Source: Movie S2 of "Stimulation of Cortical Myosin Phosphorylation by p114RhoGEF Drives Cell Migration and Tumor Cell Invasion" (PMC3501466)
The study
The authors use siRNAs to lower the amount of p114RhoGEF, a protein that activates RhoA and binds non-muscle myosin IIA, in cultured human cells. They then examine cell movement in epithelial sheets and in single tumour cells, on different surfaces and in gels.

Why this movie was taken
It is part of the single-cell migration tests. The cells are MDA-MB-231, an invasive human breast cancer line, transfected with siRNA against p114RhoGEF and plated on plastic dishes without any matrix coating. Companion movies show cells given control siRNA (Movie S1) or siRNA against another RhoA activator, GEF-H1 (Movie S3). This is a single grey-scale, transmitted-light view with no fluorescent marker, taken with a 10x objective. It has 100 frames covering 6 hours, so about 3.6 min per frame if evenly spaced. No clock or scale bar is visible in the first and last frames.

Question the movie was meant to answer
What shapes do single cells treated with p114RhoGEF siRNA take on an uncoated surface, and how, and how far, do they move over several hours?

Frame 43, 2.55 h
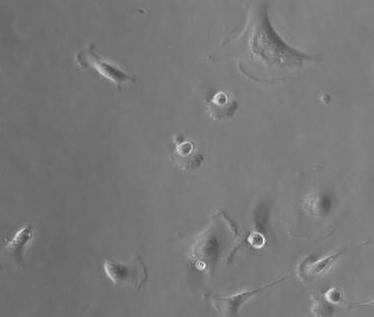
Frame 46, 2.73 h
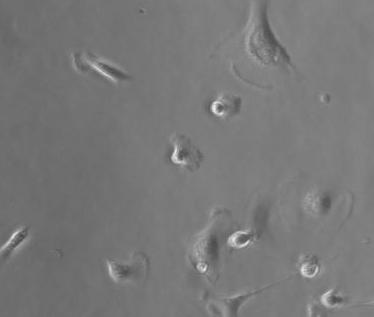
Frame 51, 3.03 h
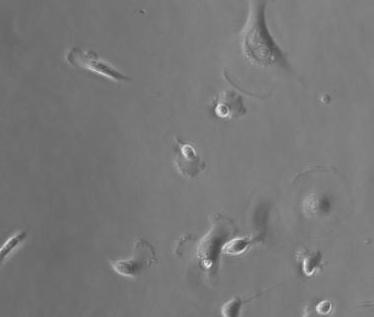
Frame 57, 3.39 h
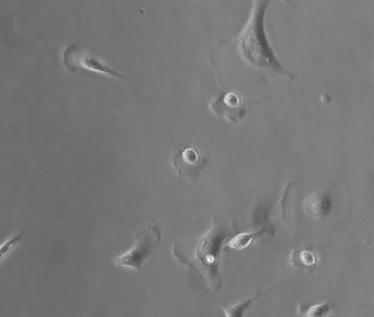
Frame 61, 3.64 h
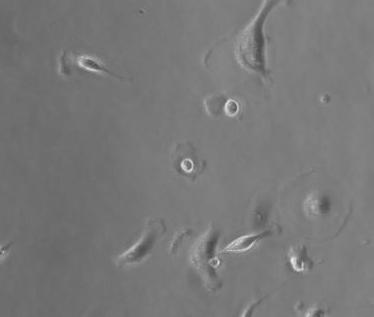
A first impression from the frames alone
A flat cell's lamella touches the small rounded cell, withdraws, and the small cell moves toward it: possible towing, seen twice with different partners. At 2.55-2.73 h the lowest cell's broad lamella meets the rounded cell, the sheet collapses, and the rounded cell ends closer to the lowest cell and elongated. At 4.00-4.30 h the disc-like cell's straight facing edge meets the same cell, now detached and round. That edge fades, and the round body moves more than a body width toward the disc-like nucleus without making a visible broad lamella. The frames show the sequence in both cases. The inference is that a retracting lamella, through retrograde flow or a brief adhesion, can carry a weakly gripping neighbour. Some of this cell's large net distance would then be passive, which matters for any migration score. Its own thin processes, or recoil after the 4.00 h detachment, remain real alternatives.

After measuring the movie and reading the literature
Small cell jumps when its tail lets go
In one of the two moves that looked like towing by a neighbour, a small tumour cell instead loses its rear grip and springs to its own front foot; in the other, a brief pull by the neighbour cannot be excluded.

The tests that would settle this, timing at the contact within seconds and a force or adhesion marker, cannot be run on this movie. What follows concerns one cell and two events.

The first reader saw a small round cell move toward a flat neighbour twice and proposed that withdrawing lamellae towed it. Both moves are real: about 20 px (one body width) at f43-47 and 41 px (2.3 body widths) at f66-70, against a usual step of 2.5 px and little drift.

The second is better explained without towing. Beforehand the cell is stretched, its tail on the lowest cell and its own foot creeping toward the disc cell for more than ten frames. Between f66 and f67 the tail lets go, the cell rounds and the body jumps 17 px; it stops beside its foot. At the one height where the disc edge could be followed it moves toward the cell, opposite to the slide, and then fades. Nearer the foot it shifts the other way by eye, perhaps pushed by the arriving cell. Because motion outlasts the release, recoil alone is too little and contraction or crawling must contribute (inference).

The same cell goes from stretched to round with a jump in 3 of 3 inspected releases. Only one, at f14-15, is visibly clear of the disc cell; at f95-96 it lies over it. One control-siRNA cell also rounds abruptly, toward a neighbour and with little displacement, so it supports the shape change more than the jump. No effect of p114RhoGEF can be claimed.

The first move stays open. A lamella cusp and a thin bridge meet the cell at f43-44 and the sheet then collapses. Beside the contact the edge remains forward until f45-46 while the cell already moves, and about 5 px undo the previous step. Against my reading, the cusp seems to bend back by f44, and over three contacts with this neighbour the cell followed the withdrawal twice. Mutual adhesion and pulling is favoured; a tug is not excluded.

The source paper does not describe these events in the passages and figures opened. Recoil after rear release, mutual pulling of colliding cells and rearward transport of beads are known. The practical remainder is a caution: a few sudden releases make up much of this cell's displacement and would enter a track-based score, if this cell was scored, which is unknown.

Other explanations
1. Towing by the disc lamella, event 2: about 8%. For: the edge lies by the foot, fades, and near the foot shifts rightward by eye. Against: the measured part of the edge advances; tail release gives the timing.

2. Towing by the lowest cell, event 1: about 35%. For: bridge, cusp bending back by f44, sheet collapse, and the cell following in 2 of 3 contacts. Against: edge beside the contact still forward while the body moves; partial reversal of the previous step; the cell has processes of its own; 1 of 3 contacts went the other way.

3. Contact inhibition with lamella collapse and mutual tension: overlaps the main reading of event 1; no force or adhesion marker.

4. Drift or tracking error: under 2%. The dark patch is fixed in all frames viewed and similar patches lie in S1, so probably optical.

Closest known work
Nearest for event 2: PMC6414652 (opened, passages). Trailing-edge failure gives recoil and forward translation; it cites Chen's retraction-induced migration on rigid glass. Differs: deformable fibres in its own work; here the tail was on or beside another cell.

Nearest for event 1: PMC4398973 (opened, passages). Colliding lamellae couple, cells accelerate toward each other, tension is released; quotes Abercrombie and Heaysman 1953. Differs: fly hemocytes, actin imaged, seconds scale.

PMC5299216 (opened, passages): beads carried rearward on a lamellipodium; the towing idea for a 1 micrometre bead.

PMC5988567, PMC4552721: abstracts in search only. The towing search gave nothing relevant.

Left as new: only the unproven possibility of a lamella dragging a whole neighbour in event 1.

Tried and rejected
Went against my reading: the cell followed the lowest cell's withdrawal in 2 of 3 contacts; f95-96 is not contact-free; at f14-15 the disc edge also shifted rightward; the lower disc edge shifts rightward in event 2; motion outlasts the release. The S1 case is weak: the cell rounds toward the neighbour it had been touching and its far end is lost, with a body shift of only about 5 px by eye.

Failed tests: automatic contour for S1 f9-11 found no body. Automatic edge lines for the f22-35 contacts were contaminated by the small cell and not used. The shortening count (5, 31, 8) missed all three focal releases and was dropped. All-body displacement ranking mixes real moves with segmentation switches. f96-100 had to be re-seeded by hand. S3 near-contacts gave no clear slide; one S3 cell rounded and divided. My first account cited S1 f70-72 as a repeat; without measurement I drop it. Scale bar not used; pixels and body widths kept.

Not possible here: seconds-scale timing, force, adhesion or actin markers, isolated-cell experiment.

